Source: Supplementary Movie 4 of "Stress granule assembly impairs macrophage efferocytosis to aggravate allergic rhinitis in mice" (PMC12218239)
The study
The authors examine stress granules, cytoplasmic assemblies of RNA and protein scaffolded by G3BP1, in macrophages, and ask whether they bear on efferocytosis, the engulfment of dying cells. They use mice lacking G3bp1 in macrophages (G3bp1mac-/-) and floxed controls (G3bp1f/f).

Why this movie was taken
It follows both macrophage genotypes live in one dish under stress. Macrophages were given house dust mite allergen (HDM) and co-cultured with apoptotic human Jurkat cells. Red: G3bp1f/f macrophages (PKH26 membrane dye). Green: G3bp1mac-/- macrophages (PKH67 membrane dye). Cyan: apoptotic Jurkat cells (CellVue Claret membrane dye). A blue signal is also present; the movie caption does not say what it is. Single panel, time-lapse on a Leica confocal. Scale bar 25 µm. An orange arrow is overlaid in some frames. Frame interval and total duration are not given, no clock is printed, and the exact macrophage source is not stated for this movie.

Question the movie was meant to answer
How do macrophages of each genotype interact with apoptotic cells over time after HDM?

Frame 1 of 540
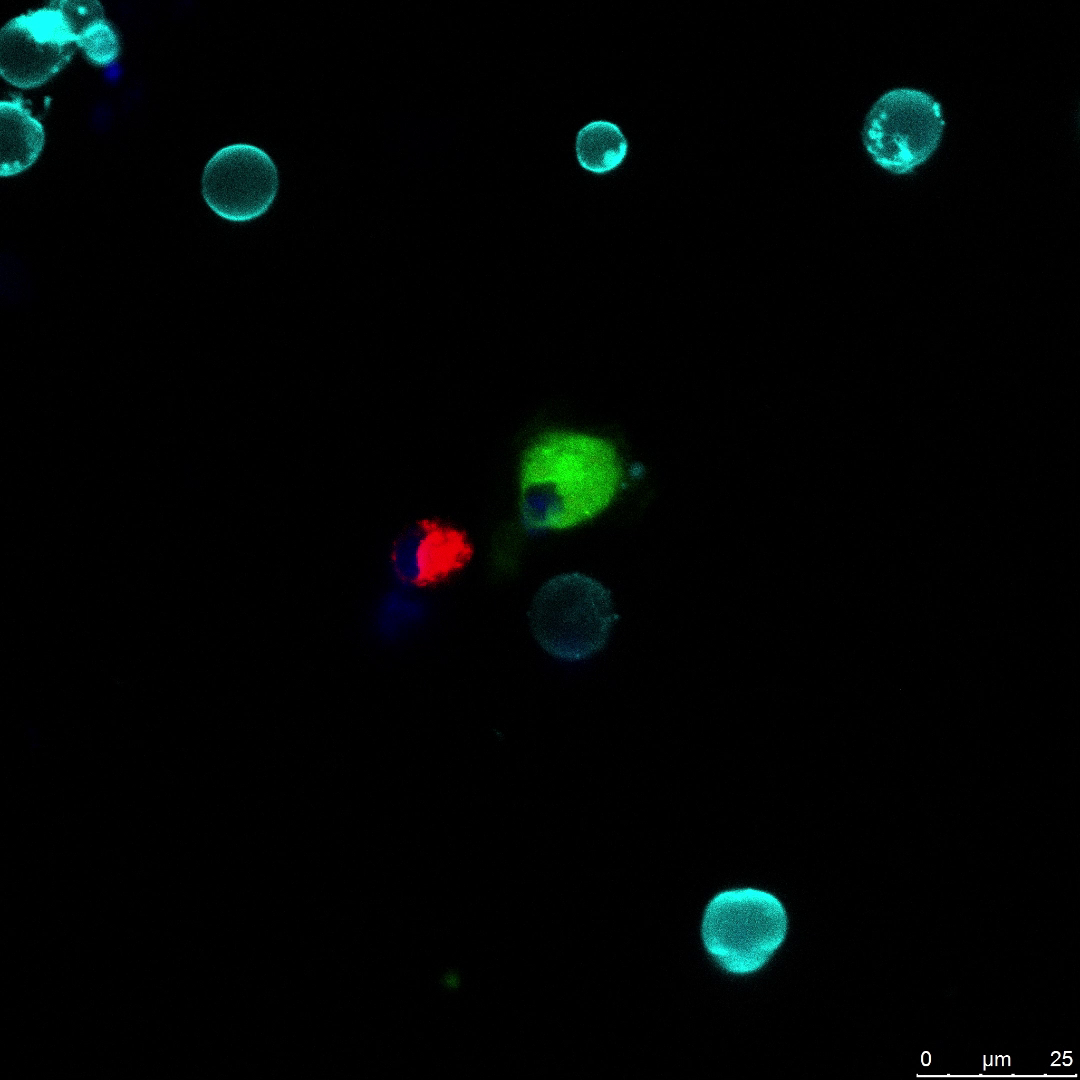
This dish sets up efferocytosis, the clearance of dying cells. Apoptotic cells expose phosphatidylserine, and macrophages recognise it through receptors and bridging proteins, wrap the target in an actin-driven cup, seal it into a phagosome and digest it. HDM adds stress. In other systems, stress that stalls translation makes G3BP1 condense with untranslated mRNA into stress granules; macrophages lacking G3BP1 should form them poorly. Sharing a dish gives both genotypes the same allergen and prey, so the test is whether losing G3BP1 changes capture or engulfment. Granules themselves are not labelled.

At the start, one macrophage of each genotype sits a few micrometres from the other, and neither contains obvious CellVue Claret-labelled material. The control's PKH26 is concentrated in a ragged, granular mass, probably including internalised membrane, while PKH67 fills the larger knockout cell more evenly. Each has a dye-poor pocket holding the unidentified signal, plausibly a nuclear stain. The Jurkat cells are mostly round, some with bright membrane patches or clustered with smaller bodies, as expected of apoptosis. A faintly labelled one lies close to both macrophages, apparently not touching either in this plane; a small Claret-positive particle beside the knockout cell may be an apoptotic fragment. Engulfment is not yet evident.

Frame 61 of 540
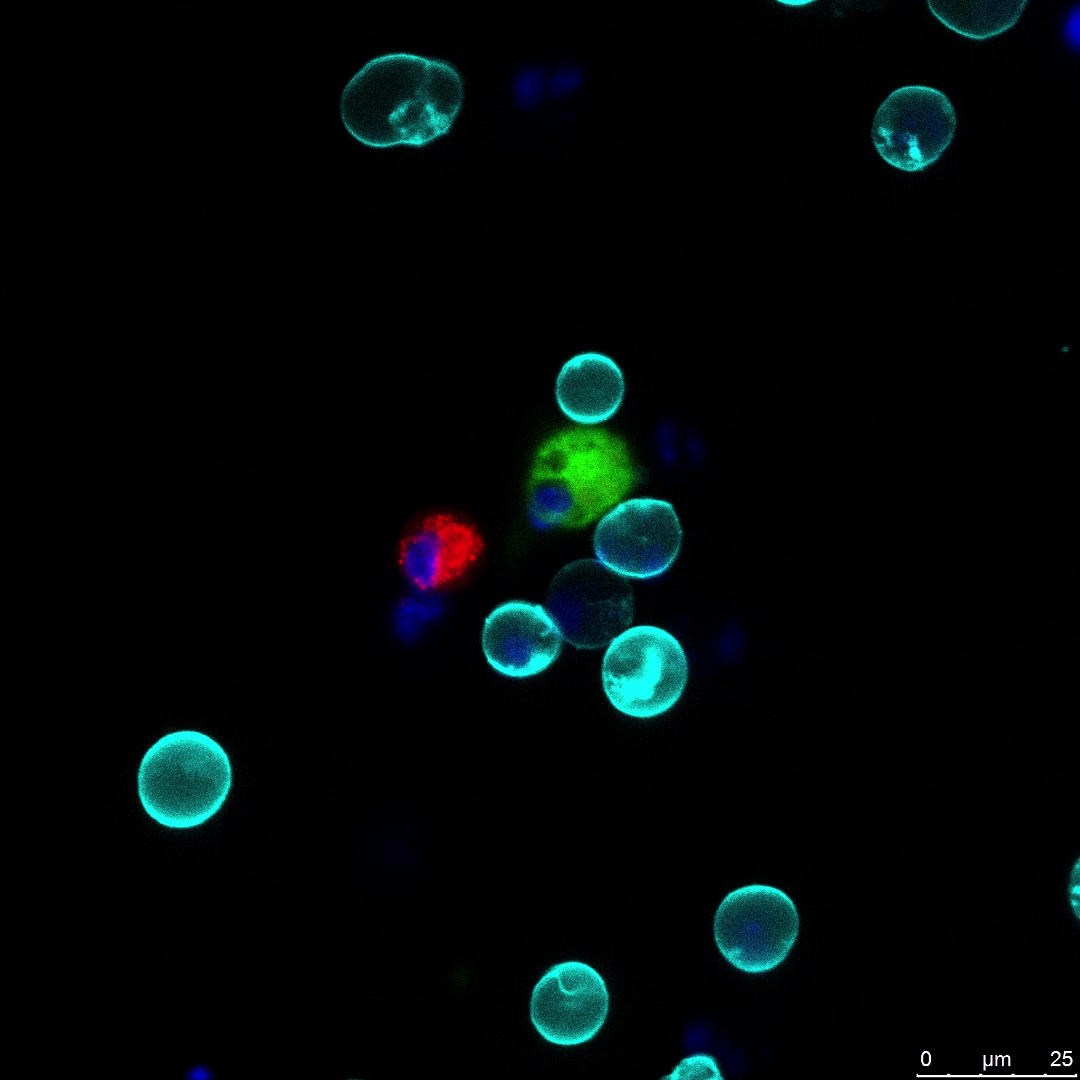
The system is moving from search to contact, and prey delivery is doing most of the work. Both macrophages stay almost where they began, while apoptotic Jurkat cells, which cannot crawl, come and go around them, presumably drifting and settling. One comes to rest against the knockout macrophage and is still there at the end of the interval; a smaller one now lies at its opposite edge. Others gather around the faint Jurkat cell, leaving the control with neighbours a few micrometres off but no clear contact.

The lasting contact could be phosphatidylserine-dependent tethering, but Jurkat cells far from any macrophage also stay put, so simple settling explains it equally well. The contacted cell keeps its complete Claret-labelled rim, and no PKH67-labelled cup surrounds it, so binding has not visibly become engulfment.

Dye-poor vacuoles are now clear in the knockout cell. They hold no obvious Claret and may be macropinosomes, or older compartments revealed by a focus shift. Unequal prey supply means this is not yet a genotype difference.

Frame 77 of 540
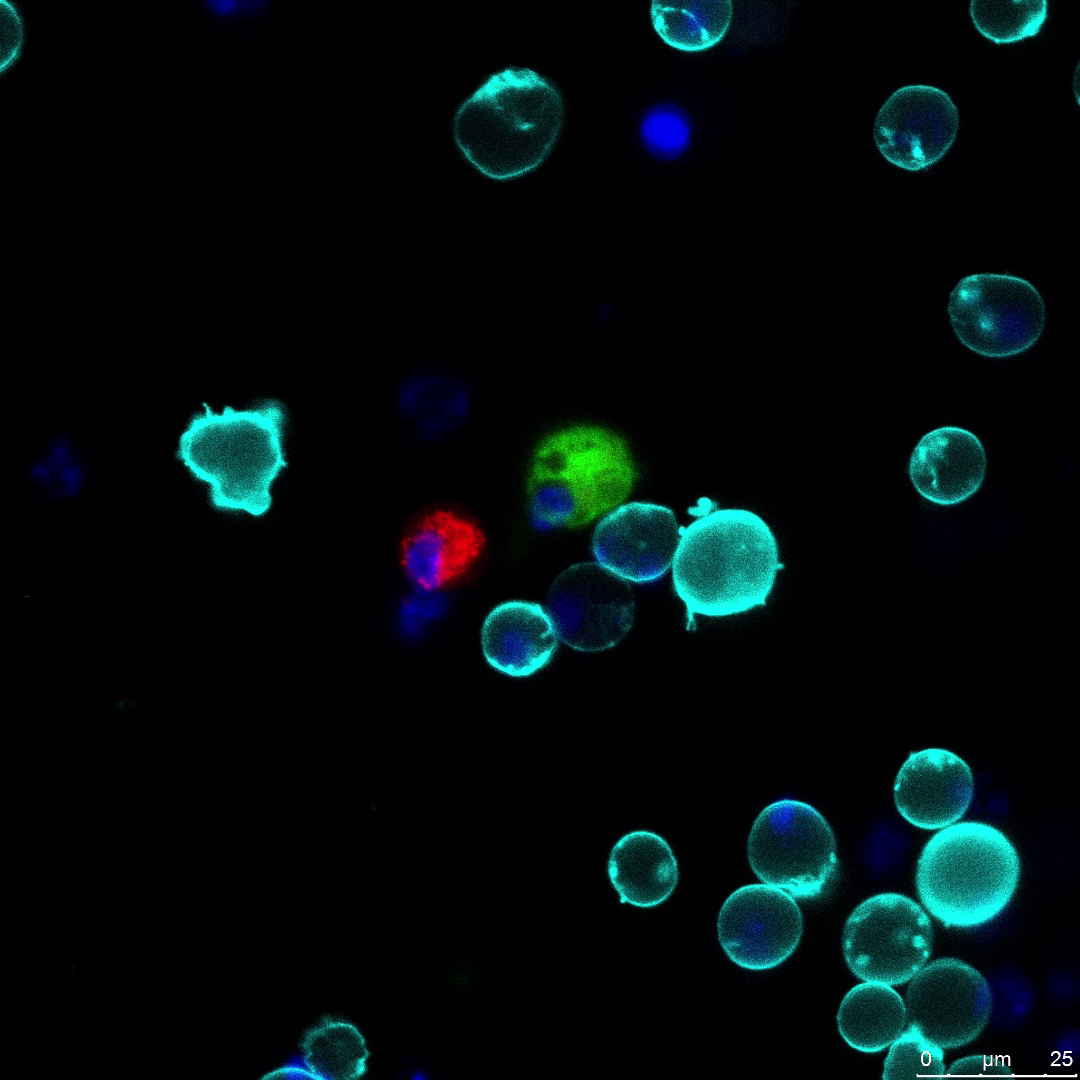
The prey around the macrophages has turned over, but neither macrophage has visibly engulfed a cell. The scene holds still and then changes in one step, so the images are probably sparse in time and the speed of the exchange can't be read. The small Jurkat cell at the knockout's far edge is gone with no Claret signal inside the macrophage, so it most likely detached and drifted off, showing that touching need not mean capture. The other contacted cell stays, its rim complete. Stable tethering is possible, but distant Jurkat cells also held their places, so adhesion to the dish could explain it.

Newly arrived prey includes a lobed, spiky cell and a large one with blebs and thin projections. In apoptotic cells generally, caspase-activated ROCK1 drives blebbing, which fits, though no bleb is seen forming here.

The knockout's vacuoles persist and still lack Claret, which makes them more likely to be real compartments. The control remains without clear prey contact.

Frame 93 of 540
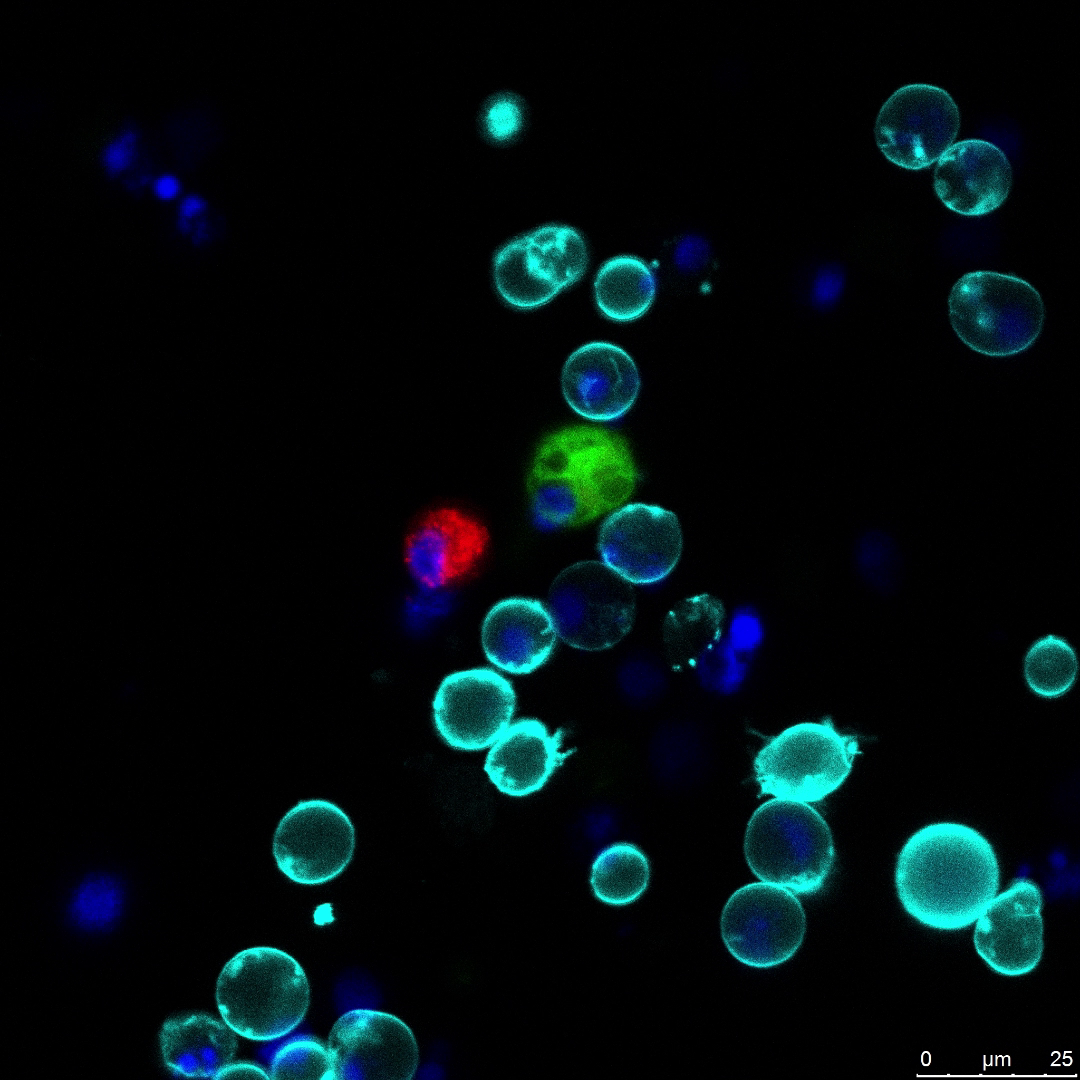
The knockout macrophage has gained a second potential target, but engulfment still isn't visible in either genotype. A Jurkat cell has arrived at its upper edge, touching or nearly so, while the earlier contact holds at its lower edge. That earlier cell stays even though the large blebbed neighbour pressed against it has gone; it now looks rounder and sits fractionally farther out, probably because the squeeze was released. Its persistence favours some attachment, but several Jurkat cells away from macrophages also outlasted the exchange, so phosphatidylserine-dependent tethering is not established. Its Claret-labelled rim remains complete, with no PKH67-labelled cup.

The knockout's vacuoles persist without Claret, so they give no sign of ingested prey membrane. The control still lacks clear contact.

The prey varies in state: one newcomer bears fine spikes, while another has a broken, punctate Claret outline beside bright lobes of the unidentified signal. If that signal marks DNA, this could be nuclear fragmentation in late apoptosis.

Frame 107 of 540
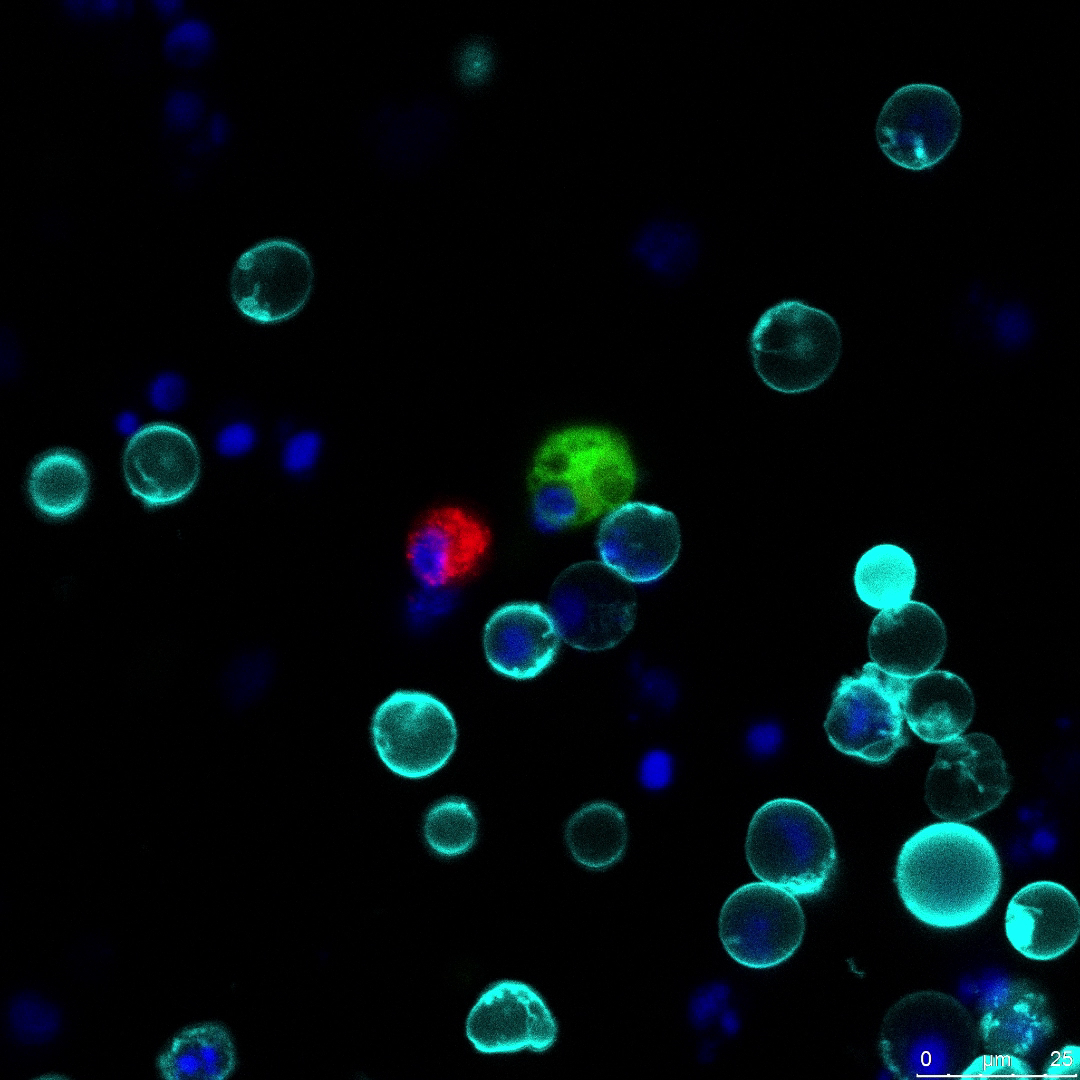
The knockout macrophage has lost its newer potential target but kept the older one, so contact has again failed to become capture. The Jurkat cell at its upper edge is gone, and no Claret-labelled material has appeared inside the macrophage, which points to drifting away, not uptake. The lower cell has now stayed through another exchange of prey, with its rim still complete.

That selective retention fits tethering through phosphatidylserine receptors, but a touching pair, a large bright cell and others far from any macrophage also stayed. Some Jurkat cells are probably stuck to the dish while others float past, so persistence alone can't show recognition.

Neither macrophage has put out a visible pseudopod or cup, and the knockout's vacuoles are unchanged and free of obvious Claret. The actin remodelling needed for engulfment is therefore not evident in this plane. The control still has no clear prey contact, so the genotypes can't yet be compared fairly.

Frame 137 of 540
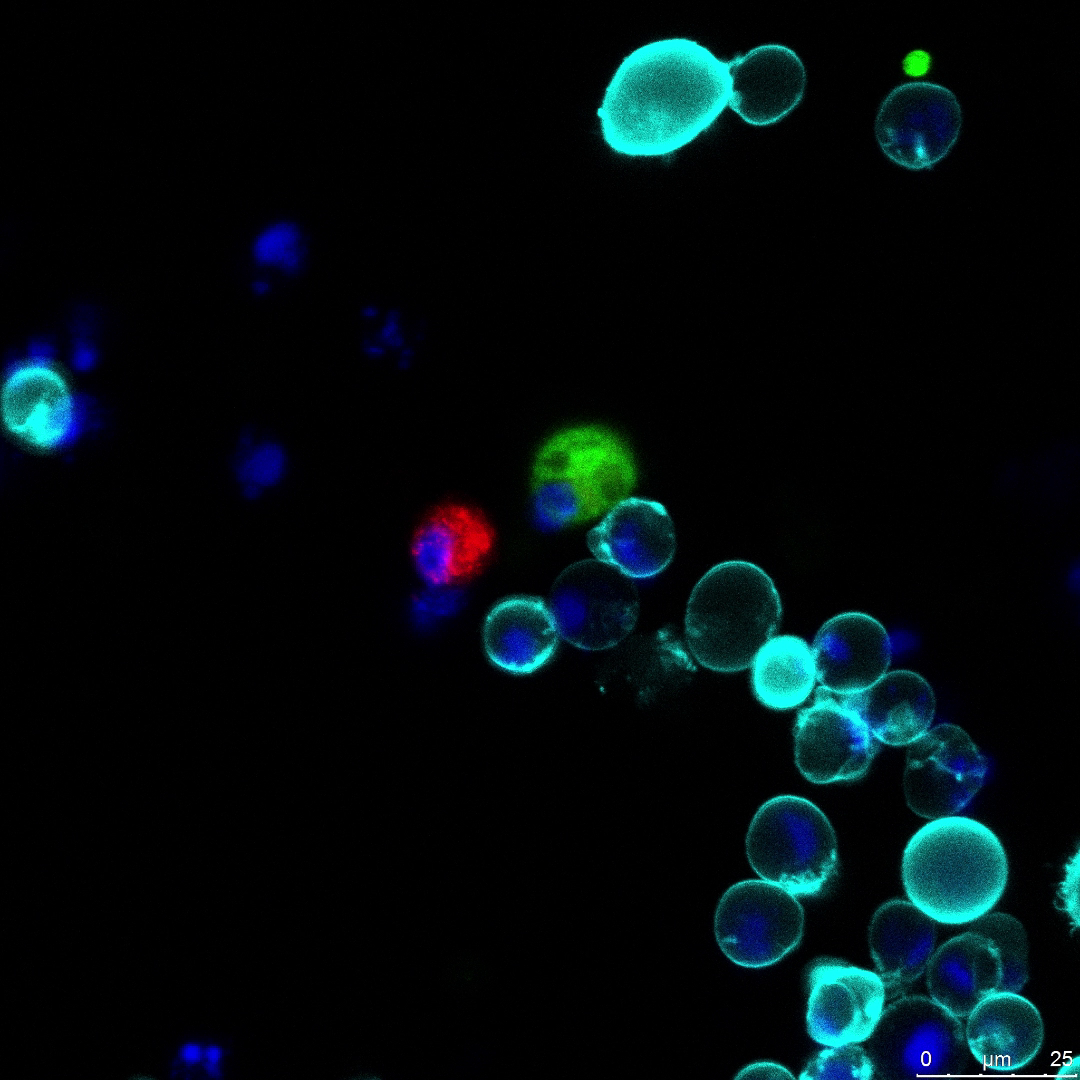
The prey is sorting into cells that drift away and cells that hold, while neither macrophage visibly engulfs anything. Many loose Jurkat cells have left, but a linked group stays together as it compacts: its brightest member swings around a neighbour, and a large newcomer joins, extending the group toward the macrophages. Such joint movement suggests that apoptotic cells stick to one another, with drift or currents supplying the motion.

The Jurkat cell beside the knockout macrophage remains and now has a Claret-labelled bulge near the contact. This could be an apoptotic bleb, a settled fragment or rotation of the cell; it isn't a phagocytic cup, which should carry PKH67. The knockout's vacuoles still lack obvious Claret.

Earlier notes gave the control no clear contact, but a Claret-poor body carrying the unidentified signal has persisted against its lower edge, possibly an attached nuclear fragment. A small PKH67-positive body far from the knockout is probably macrophage debris, not evidence of uptake.

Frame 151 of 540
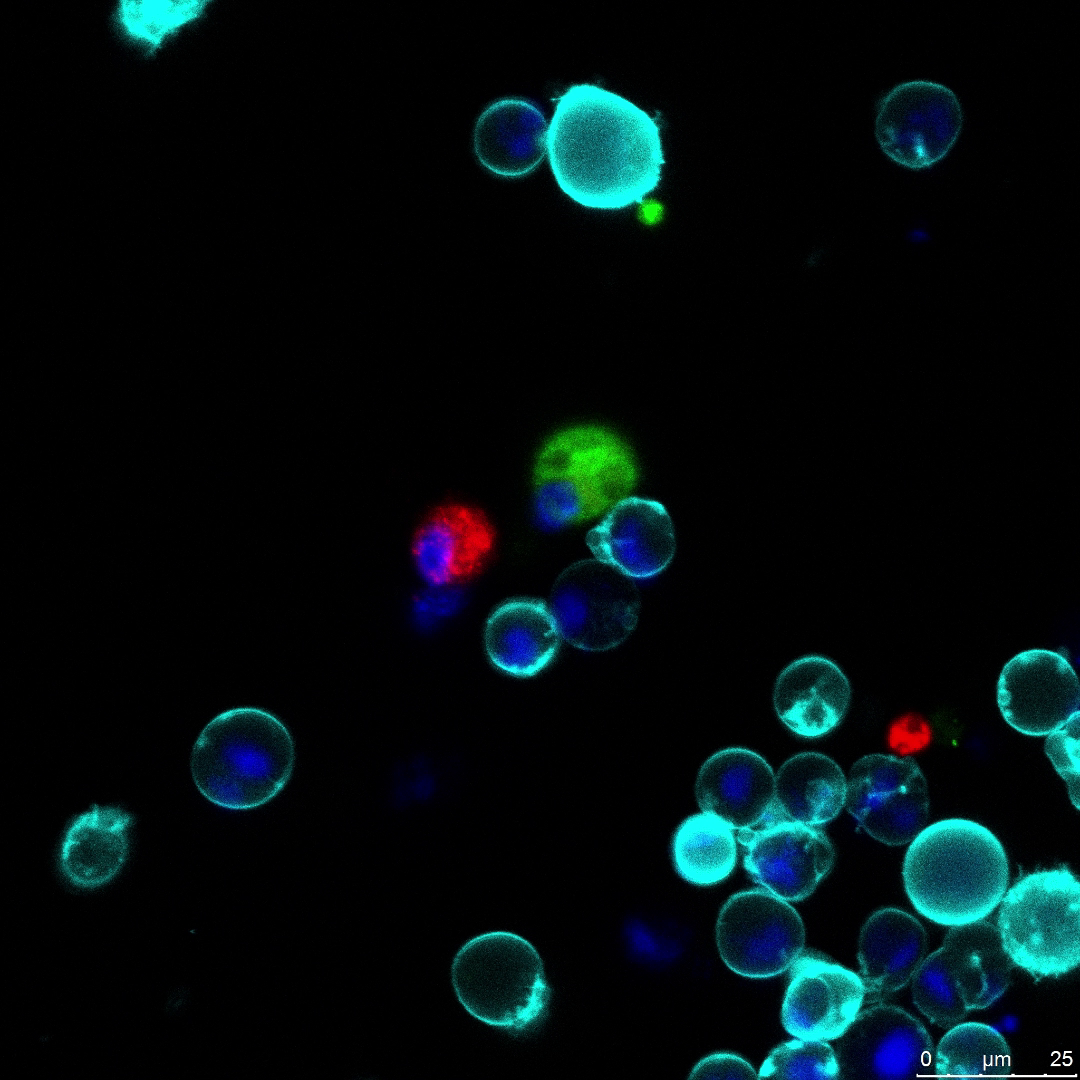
Apoptotic prey keeps being carried past two stationary macrophages, and neither visibly engulfs it. The linked Jurkat group has moved as a unit away from the macrophages, its members keeping much the same neighbours, while the large cell that extended it toward them is gone. This strengthens the case for cells sticking to one another and shows that the earlier approach was passive drift, not attraction to the macrophages.

The knockout's Jurkat contact persists again, with its bulge unchanged and no PKH67-labelled cup around it. That stability suggests a blocked or very slow step after contact, but simple adhesion to the dish still fits, since the two Jurkat cells below it also hold.

Several Claret-poor bodies elsewhere have left, whereas the one against the control stays, which makes attachment there more plausible. A small PKH26-positive body now lies by the prey group. Like the small PKH67-positive bodies, it is probably macrophage debris, so it isn't evidence of a second control cell capturing prey.

